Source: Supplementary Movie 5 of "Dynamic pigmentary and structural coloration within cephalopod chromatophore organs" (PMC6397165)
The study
The authors examine how chromatophore organs in the skin of the squid Doryteuthis pealeii handle light, using optical and electron microscopy, proteomics, antibody labelling and computation. Each organ has a central pigment cell, wrapped by sheath cells and attached to radial muscles; the pigment cells are yellow, red or brown. Iridophores are separate reflective structures deeper in the skin.

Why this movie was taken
It tests the skin under electrical stimulation. The squid was anaesthetised in ethanol and decapitated. A Grass S9 stimulator is applied in four epochs, with one lead touching the skin and the other in the bath. The light is stationary and set at an angle. There is no dye or fluorescent label; the colours are those of the skin itself. The authors state that no iridophores are visible in this field. Single panel; there is no printed clock or scale bar, and the frame interval, scale and stimulus times are not given.

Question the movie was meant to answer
What happens to the chromatophores and to the light coming from the skin when it is stimulated electrically, where, and how fast?

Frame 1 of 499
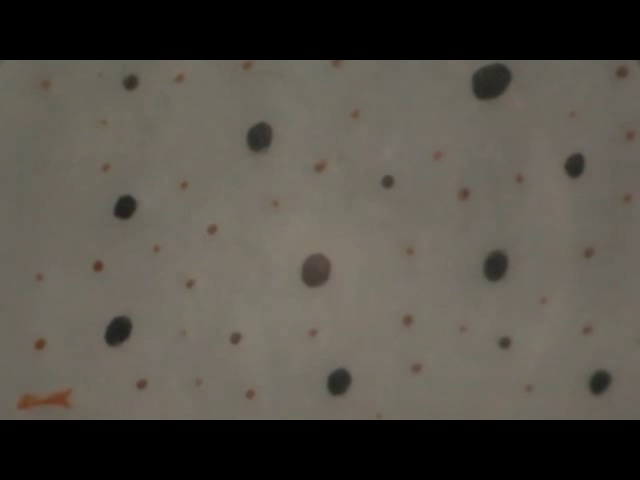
The skin is at rest: nearly all its chromatophore organs are retracted, so their pigment covers little of the pale tissue between them. Each organ is a neuromuscular unit, with a pigment cell containing an elastic sac of granules, wrapped by sheath cells and pulled outward by radial muscles. In squid generally, motor neurons whose cell bodies lie in the brain excite these muscles. Contraction stretches the sac into a thin disc within a fraction of a second, and elastic recoil closes it on relaxation. Decapitation removes that central drive, so current from the skin electrode must act on the severed motor axons, the muscle fibres or both.

The large, dark, rounded spots are probably brown chromatophores, and the many small reddish to orange dots are red and yellow ones, their pigment packed densely. Retraction is not uniform: one central brown cell is broader and paler than most, perhaps slightly expanded, and an orange cell at one corner is drawn into a bow-tie, as if muscles on two opposite sides are holding it open.

The test is which organs open, how quickly, and whether the returned light changes with them. With no iridophores visible here, any bright colour would point towards the chromatophore organs themselves, though the angled light could also add surface glare.

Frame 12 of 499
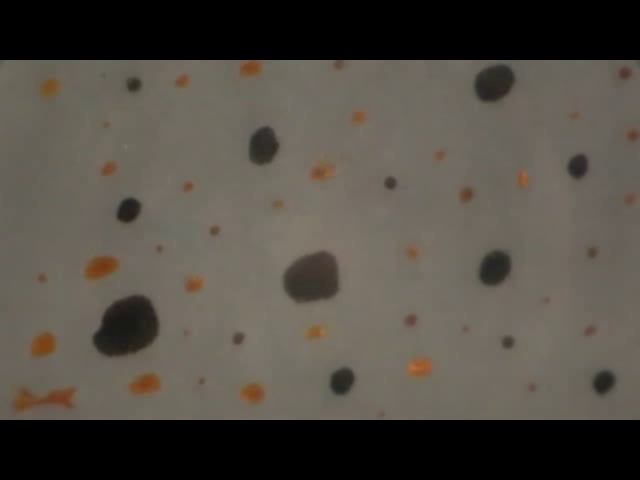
The first stimulus has probably just arrived: the organs stay at rest through frame 10, then a subset is open by frame 12, too fast for anything but direct muscle pull on the pigment sacs. Even with the brain gone, the peripheral motor axons or radial muscles still respond.

Recruitment is patchy. The brown cell near the bow-tie organ roughly doubles in width and the central brown cell also spreads, while the brown cell just above the first barely changes. Many small organs open, most strongly on the bow-tie side, and others beside them stay shut. This could reflect uneven current spread, or excitation of particular motor axons, each of which serves several organs in squid.

As small sacs widen, their dull reddish dots turn orange to golden, consistent with a thinner pigment layer. A few also show bright flecks confined to the organ, an early hint of reflection there, though surface glare is not excluded.

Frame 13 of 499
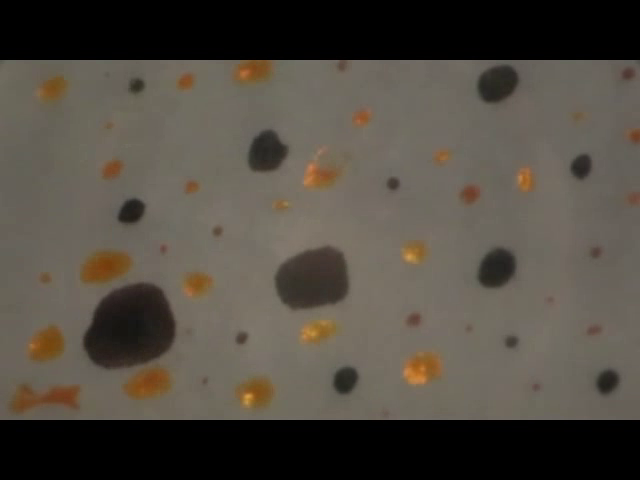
The recruited organs are still opening, so their radial muscles are still shortening one frame later. The brown cell near the bow-tie widens by roughly another 40% and loses most of its side notch. Its rim turns paler brown while the core stays dark, as expected if pigment thins first at the pulled edge. The central brown cell becomes squarer, suggesting tension at a few muscle attachments. A brown cell farther above the central one (called the upper brown cell from here) grows a small point on one side, probably from local muscle pull. Several brown and small red organs remain shut.

Many orange organs broaden into golden discs, and bright flecks multiply within them. In one organ above the central brown cell, flecks also arc past the dense pigment over a faintly coloured area. Closed neighbours and the skin between do not sparkle under the same fixed light, which weakens simple surface glare as the explanation, although tilting could contribute. The sheath cells around the sac are a plausible reflector, but this view cannot resolve them.

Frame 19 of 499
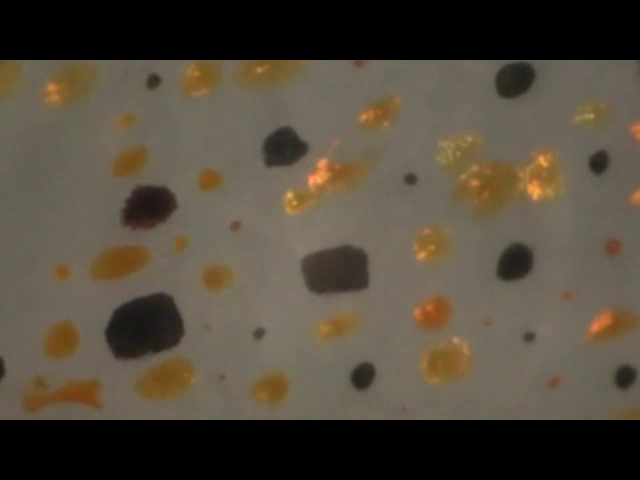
The organs nearest the bow-tie cell peak and begin to relax while others are still being pulled open, so the skin is not responding in unison. The large brown cell there is widest around frames 15–16, then shrinks and darkens by frame 19 as its pigment packs together again, presumably by elastic recoil as its muscles relax. The central brown cell follows a similar course. The brown cell above the first opens late, gaining a scalloped, reddish-brown rim, probably from muscle pull at many attachments. Organs on the opposite side also keep widening, perhaps through delayed axonal recruitment or spreading muscle activity.

The sparkle tracks these local phases: one golden organ between the two large brown cells brightens as it opens and loses its flecks as it closes, while late openers gain them. Some broad golden discs stay dull, so opening alone is not sufficient; reflector angle probably matters too. Several dots called red open golden, so resting colour was an unreliable guide to type.

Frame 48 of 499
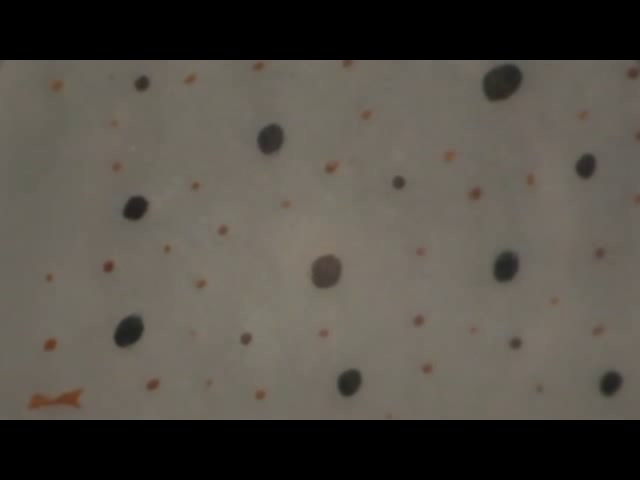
The skin has returned to rest as the radial muscles relax and elastic recoil closes the pigment sacs. Organs nearest the bow-tie cell, which peaked first, are almost shut by frame 24, while the late-opening brown cell and several golden organs on the opposite side lag. Nearly all are retracted by about frame 29, with only slow tightening until roughly frame 33 and little change afterwards. Golden discs shrink back through orange to reddish dots, supporting pigment-layer thickness as the reason for their colour change.

The sparkle disappears with closure: at frame 24 it persists mainly in a few late organs that are still open, then vanishes under the same fixed light. This reversibility ties reflection to organ expansion, though it cannot separate exposure of a reflector from its reorientation.

The central brown cell settles round but still broad and pale. Its centre darkened as the sac opened and pales again as it closes, and its brown neighbours do the same, so neither sparse pigment nor partial expansion explains the paleness well. It lies in the brightest part of the pale tissue, so haze or scattered light over a small sac is likelier. The bow-tie organ narrows yet stays stretched, probably by sustained muscle tension.

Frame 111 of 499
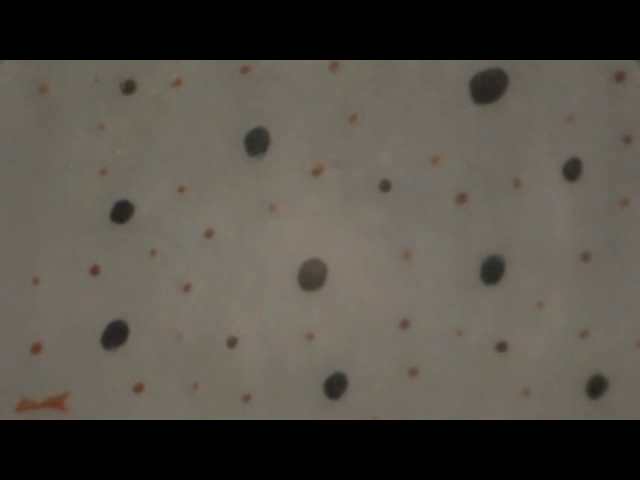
The skin stays at rest between stimuli. The pigment sacs keep their retracted size from frame 48 to 111, and none twitches open, although the first response took nearly 20 frames from opening to closing. The whole patch shifts slightly as a unit, with the spacing between organs preserved, so this is movement of the tissue or camera and not muscle action on individual sacs.

This quiet suggests that the radial muscles receive little or no ongoing drive once the brain is removed, and that the first stimulus left no visible after-discharge. Ethanol may also suppress spontaneous firing. The bow-tie organ remains the exception, still stretched along one axis, which fits lasting tension or a mechanically distorted sac better than the stimulus.

The closed organs show no sparkle under the same light. One faint speck between organs persists at rest, so it is probably surface glare or debris, unlike the flecks that came and went with expansion.

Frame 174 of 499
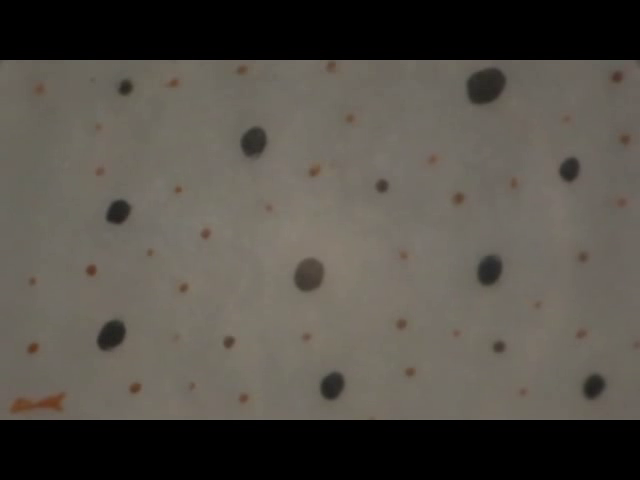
The skin remains at rest through frame 174, with no sign that a second stimulus has recruited any organ. The brown, red and orange pigment sacs keep their retracted sizes, and no frame in the interval shows even a brief general twitch, whereas the first response was obvious within one or two frames of its start. The organs also keep their spacing as the patch drifts slightly, so no radial muscle is visibly pulling.

This longer quiet shows that holding the sacs closed needs no visible muscle activity, consistent with elastic recoil setting the resting state. The central brown cell stays broad and pale, and the bow-tie organ stays stretched, so both are stable features of those organs and not slow leftovers of the first stimulus.

No closed organ sparkles. The faint speck between organs fades without any sac moving, which further separates it from the expansion-linked flecks.

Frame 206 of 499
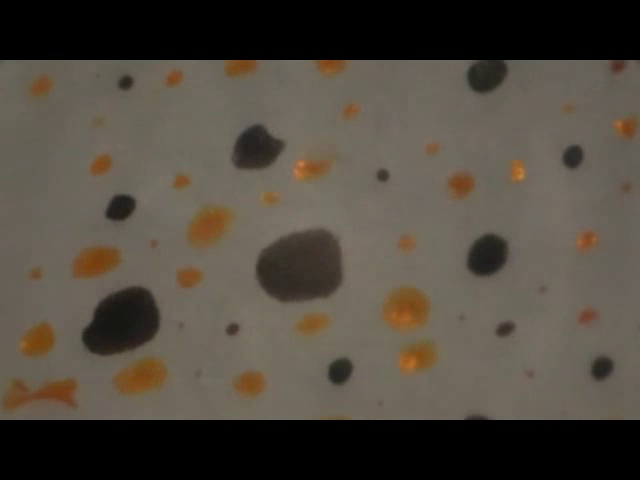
A second stimulus has probably reached the skin: organs begin opening at frame 204 and many are open by 206. The rest before it was not complete. Around frames 181–187 a large brown disc spread into one corner of the field on the bow-tie side and withdrew, while the patch held still and the brown cell near the bow-tie swelled by under a tenth in area. An isolated, slow opening like this is probably spontaneous; denervated squid chromatophores elsewhere show transient, low-frequency expansions [PMC3069962].

In the stimulated response, the cell near the bow-tie organ and the central brown cell widen nearly threefold and the upper brown cell about twofold, so the same organs respond again. Several brown neighbours stay shut, suggesting that electrode position or axon wiring sets a repeatable pattern. The upper cell's side notch probably marks a sector where radial muscles pull less. The bow-tie organ also lengthens, so its muscles still have pull in reserve.

Organs farther from the bow-tie sparkle strongly, including one narrow organ, whereas broader golden discs nearer it are mostly dull. Opening size alone therefore does not predict reflection; reflector angle remains likely. The organs also shift unevenly, perhaps because underlying muscle contracts.

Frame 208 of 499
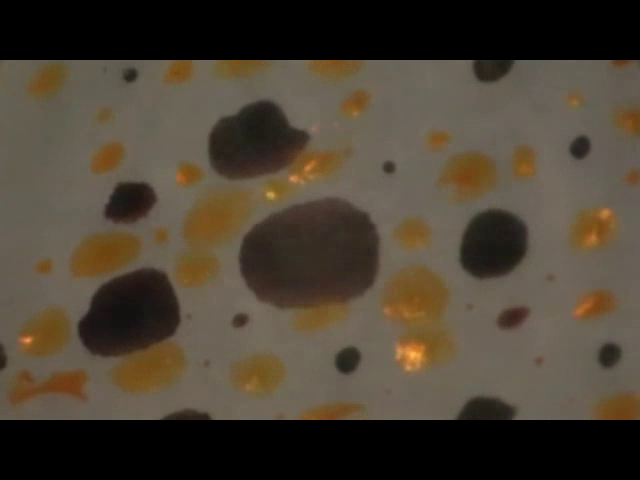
The radial muscles are still shortening, and pull is spreading to more organs over these two frames. The central brown cell widens by about 60%, and the brown cell near the bow-tie by about 30%. The upper brown cell nearly doubles, but unevenly: a dark core stays at one edge while a thinner reddish-brown skirt extends from it, so muscles on that side are probably pulling the sac out more. Two more brown cells also open well, so some of the earlier patchiness was delay; several small brown and red organs still stay shut.

Reflection keeps shifting within organs. Flecks intensify along one side of the golden organ below the largest far-side disc and appear in late far-side openers, one turning from red to orange. The narrow organ instead loses its bright flecks while widening. Loss during opening favours a tilting reflector, such as curved sheath membranes, over simple exposure. Faint flecks just beyond the upper brown cell's pointed tip could come from tissue outside its pigment, or from surface glare.

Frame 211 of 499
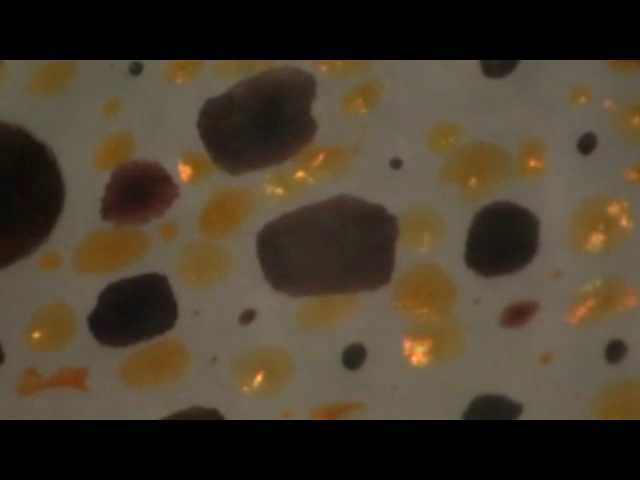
The response is splitting again into closing and opening organs, in the same order as the first time. The brown cell near the bow-tie organ shrinks by about a tenth, and a golden disc between it and the upper brown cell narrows and turns more orange, so their muscles are probably already relaxing; the golden disc beside the shrinking cell is still near its widest. The central brown cell peaks around frame 209, then contracts into a polygon whose corners probably mark attachments still under tension. The upper brown cell spreads quickly, then plateaus by frame 210. A very large dark disc spreads in from outside the field, most likely another brown chromatophore.

A dark organ I called brown, the late opener of the first response, widens by about half into a maroon disc with a serrated rim, so it may be red-type; dense packing hid its colour.

Flecks spread across far-side organs as they widen, but one small organ beside the maroon cell brightens strongly with little growth, which suits a tilting reflector. The flecks beyond the upper brown cell's tip vanish as its sac reaches that spot, perhaps because pigment now screens them.

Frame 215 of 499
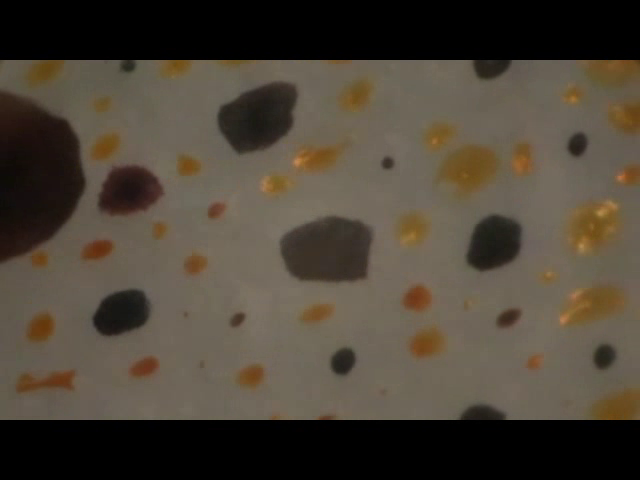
Elastic recoil now dominates on the bow-tie side. The central brown cell loses about a third of its width, as do the upper brown cell and the one beside the bow-tie. Golden discs there collapse within two or three frames into red-orange dots, while other organs remain yellower at similar size, so the two groups probably hold different pigment. The maroon cell shrinks more slowly, and the huge edge disc spreads until about frame 213 before levelling off.

Far-side organs stay open and sparkling, and two tiny dots among them turn yellow by frame 215, one with flecks. Such late opening as neighbours close suggests delayed or prolonged muscle excitation there.

The bright flecks beside the maroon cell fade over four frames as its neighbour closes, but a small yellow organ near the central cell still sparkles while shrinking. In one elongated far-side organ, greenish flecks give way to yellow-orange ones, as a tilting layered reflector could produce, though pigment filtering may contribute.

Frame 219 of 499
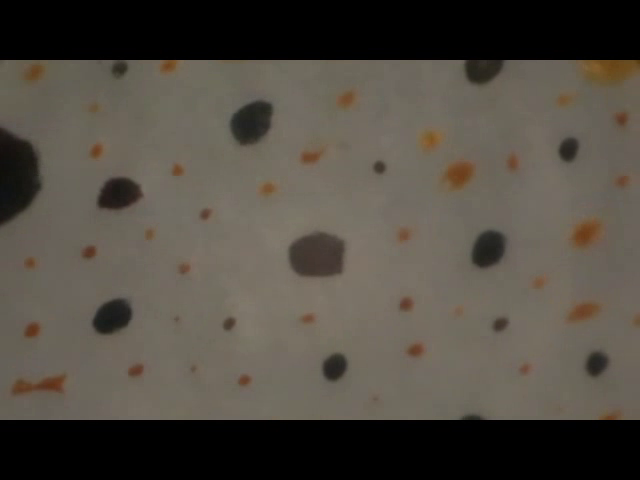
Elastic recoil now closes almost the whole patch as the radial muscles let go, including the far-side organs that opened late. The central brown cell loses about 40% of its width, shrinking by a smaller step each frame. That slowing suits passive recoil approaching rest, although fading muscle tension could also set the pace. The maroon cell and the huge edge disc lose their red and turn near-black as they shrink, and golden discs turn orange, as expected when pigment packs together. The centres of the small brown cells nevertheless grow slightly paler, most clearly in the central one, which fits haze or scattered light filling in a shrinking dark spot and not a loss of pigment.

Reflection drops faster than size. The elongated far-side organ loses its bright flecks by frame 217 while still about three-quarters as wide as at frame 215, and most other flecks go within the same two frames. A reflector that needs a particular tension or angle would behave this way. A golden organ at the far corner stays broad longest and keeps faint sparkle until about frame 218.

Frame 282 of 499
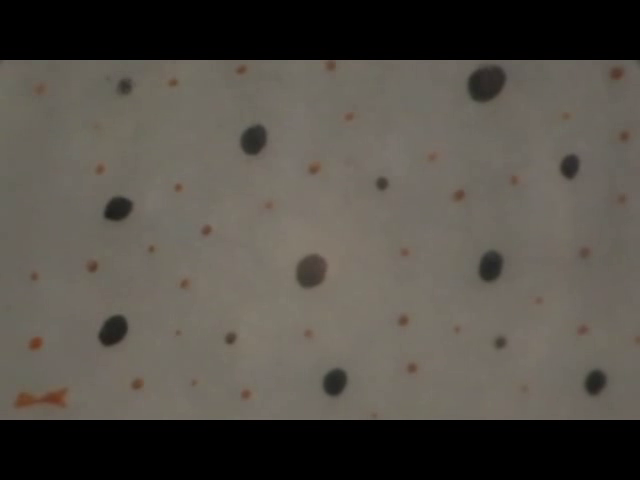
The second response ends much as the first did, with the pigment sacs recoiling and the skin settling at rest. The closing is mostly finished by frame 229: the central brown cell rounds up at about 60% of its frame 219 width, and the huge edge disc retracts out of view. Golden far-side discs become dull reddish dots, and only slight tightening follows.

The maroon cell is the exception. It packs back to black but stays slightly pointed, and at frame 282 it still covers about a fifth more area than before the stimulus, whereas its brown neighbours are within a few per cent. Either its sac recoils incompletely or a few of its radial muscles keep some tension.

The patch itself takes longer to settle. Its organs drift back mostly together, quickly at first and then ever more slowly until about frame 270, long after the sacs have closed. Slow relaxation of underlying muscle or connective tissue is a plausible cause, though a settling preparation could look similar.

No sparkle survives closure, again linking reflection to expanded organs. The bow-tie organ stays stretched, and no third response appears.

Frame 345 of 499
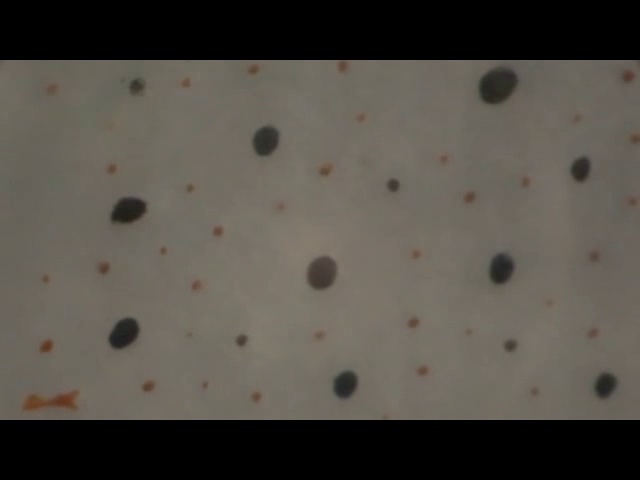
A third stimulus has probably come and gone, this time opening mainly the small golden organs. They start opening at frame 302, cover most area at 307 and are nearly all retracted by about 320. The central cell and the other brown cells that opened before show no expansion in any frame, so this is real selectivity. In other cephalopods, single motor neurons appear to serve chromatophores of one colour [PMC13345625], so this stimulus may have reached yellow axons preferentially; lower current or a moved electrode could also explain it. This weakens my earlier idea of a repeatable recruitment pattern.

Reflection is strong without brown cells: the organ above the central cell, the narrow far-side organ and others sparkle, peaking with opening at frame 307. The first of these loses most of its flecks between frames 309 and 311 while its overall width barely changes, again separating size from reflection.

Two organs follow a slower course. The maroon cell was already creeping larger from about frame 282, before the stimulus, and lengthens by nearly a fifth between 301 and 324 as golden organs close, then stays stretched. The bow-tie organ also lengthens slightly before the stimulus, opens further to about 307, then recoils.

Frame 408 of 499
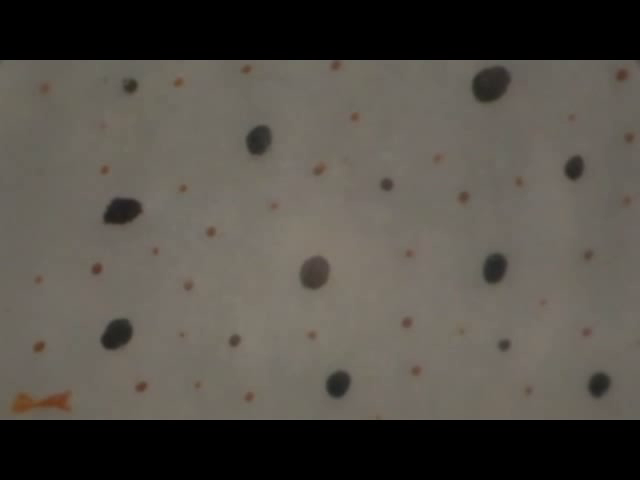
The skin is back at rest, with no fourth response yet. The small red and orange sacs and most brown ones stay retracted in every frame, without even a brief general twitch. The third response, like the others, left no general after-discharge, and no closed organ sparkles. The patch drifts slightly with its spacing kept, which is not the work of radial muscles.

The exception is the maroon cell, which stayed stretched after the third stimulus. It has not recoiled, and between frames 345 and 387 it lengthens by about 15% and becomes more angular, then eases back by about 6% by frame 408. Passive recoil would only shorten it, so a few radial muscles are probably keeping up weak local tension, perhaps through spontaneous activity; denervated squid chromatophores elsewhere also show slow, transient expansions [PMC3069962]. The bow-tie organ is also about a tenth longer and paler at one end by frame 408, which favours active, slowly varying tension there over a purely fixed distortion.

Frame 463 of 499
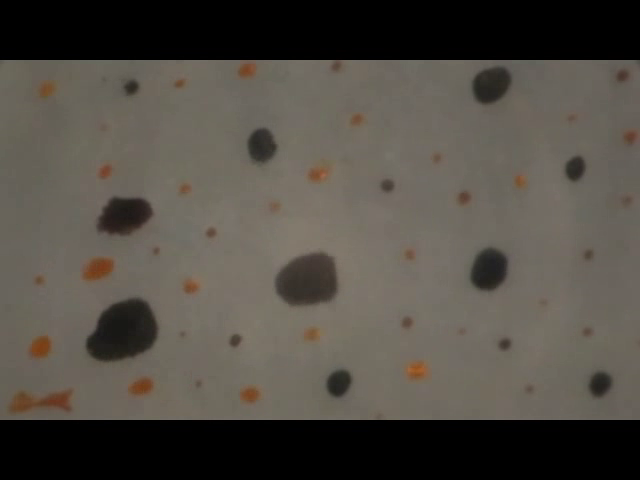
A fourth stimulus has probably arrived: most sacs stay retracted through frame 461, opening starts at 462, and many radial muscles are pulling by frame 463. The central brown cell and the one beside the bow-tie organ roughly double in width, as they did in the first two responses, so the third response was the exception and a repeatable pattern regains support. A brown cell on the far side of the central one also widens by nearly half, while several others stay shut.

The maroon, probably red-type cell had already crept about 20% longer between frames 408 and 454, gaining a redder, serrated edge as its pigment thinned, and then widened further. Its neighbour beside the bow-tie also crept, gaining about a fifth in area by frame 461. Slow stretch confined to these two neighbours, before the general opening, strengthens the case for spontaneous local muscle tension.

Flecks appear in a few small far-side organs and in the golden one above the central cell, while broader orange discs near the bow-tie stay dull. Size again fails to predict reflection, and large brown sacs open without obvious sparkle.

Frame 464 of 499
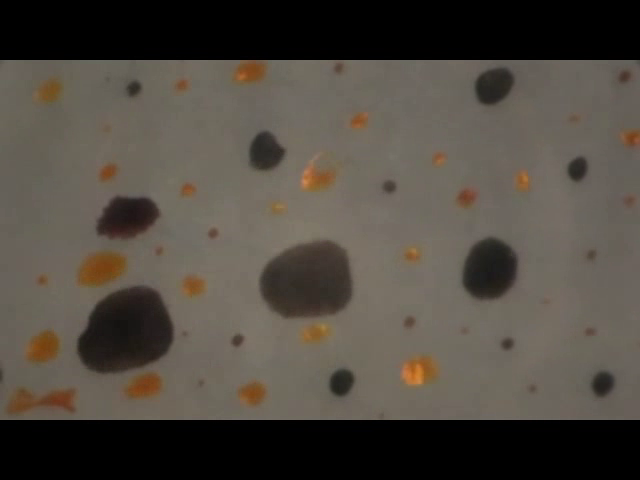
The radial muscles are near their fastest shortening: within one frame the central brown cell widens by about half, its far-side brown neighbour by nearly as much and the one beside the bow-tie organ by about a third. The maroon cell, already stretched, gains far less, perhaps because its muscles are partly shortened. The upper brown cell is drawn to a point on one side, a sign of local pull, while several brown organs stay shut.

Reflection rises in this same frame. In the golden organ above the central cell, flecks arc past the dense pigment around a nearly clear area, repeating the first and third responses. That repeat suggests a fixed structure of the organ, plausibly sheath-cell membrane or thinly pigmented sac edge, rather than chance glare. A far-side organ brightens mainly along one side, and small organs turn yellow with flecks as their pigment thins. The broad golden discs near the bow-tie also turn yellower but stay mostly dull, so thinning alone does not produce sparkle.

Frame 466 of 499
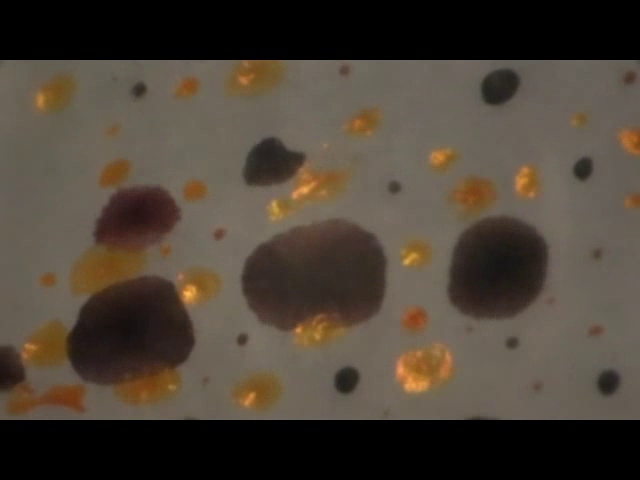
The radial muscles are still stretching the sacs, and recruitment widens to organs that lagged. Over two frames the far-side brown cell nearly doubles in width and the central one widens by more than half. The maroon cell rounds into a disc about 40% wider, slightly outpacing the cell near the bow-tie. A dull reddish dot beside the central cell swells to orange without obvious sparkle.

The golden organ below the central cell now overlaps that cell's spread pigment, yet its flecks stay bright against the brown. The reflector therefore probably lies within or above the golden organ, since brown pigment should screen a deeper source. In squid generally, yellow chromatophores lie above brown ones.

In the large far-side golden organ, flecks spread from one side to most of its rim as it widens. The golden discs near the bow-tie are not inherently dull, because several now sparkle, though the broadest still does not; local angle or tension may decide.

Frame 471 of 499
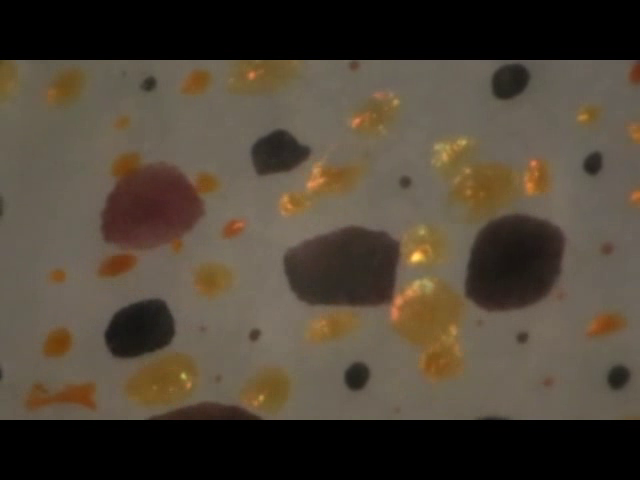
Elastic recoil takes over on the bow-tie side while other organs are still opening, so the fourth response splits by region like the first two. The brown cell near the bow-tie starts closing after frame 467 and loses almost half its width by frame 471, while the central cell peaks at 467 and shrinks into a polygon. The far-side brown cell peaks near frame 468 and the maroon one near 469–470. A large disc enters at the edge of the field, but not the huge one that dominated the second response, so recruitment is only partly repeatable.

The maroon cell spreads further than in the second response and thins to a translucent pinkish maroon while the central cell stays grey-brown, which strengthens its identification as red-type.

The late orange dot beside the central cell nearly triples in width and gains rim flecks only from frame 469. A golden organ beside the closing cell loses its flecks while still broad, again separating reflection from size. Flecks redden as the narrow far-side organ shrinks but turn yellower as a neighbour opens, consistent with filtering by the organ's own pigment; pink rim flecks on the thin golden disc suggest angle matters too.

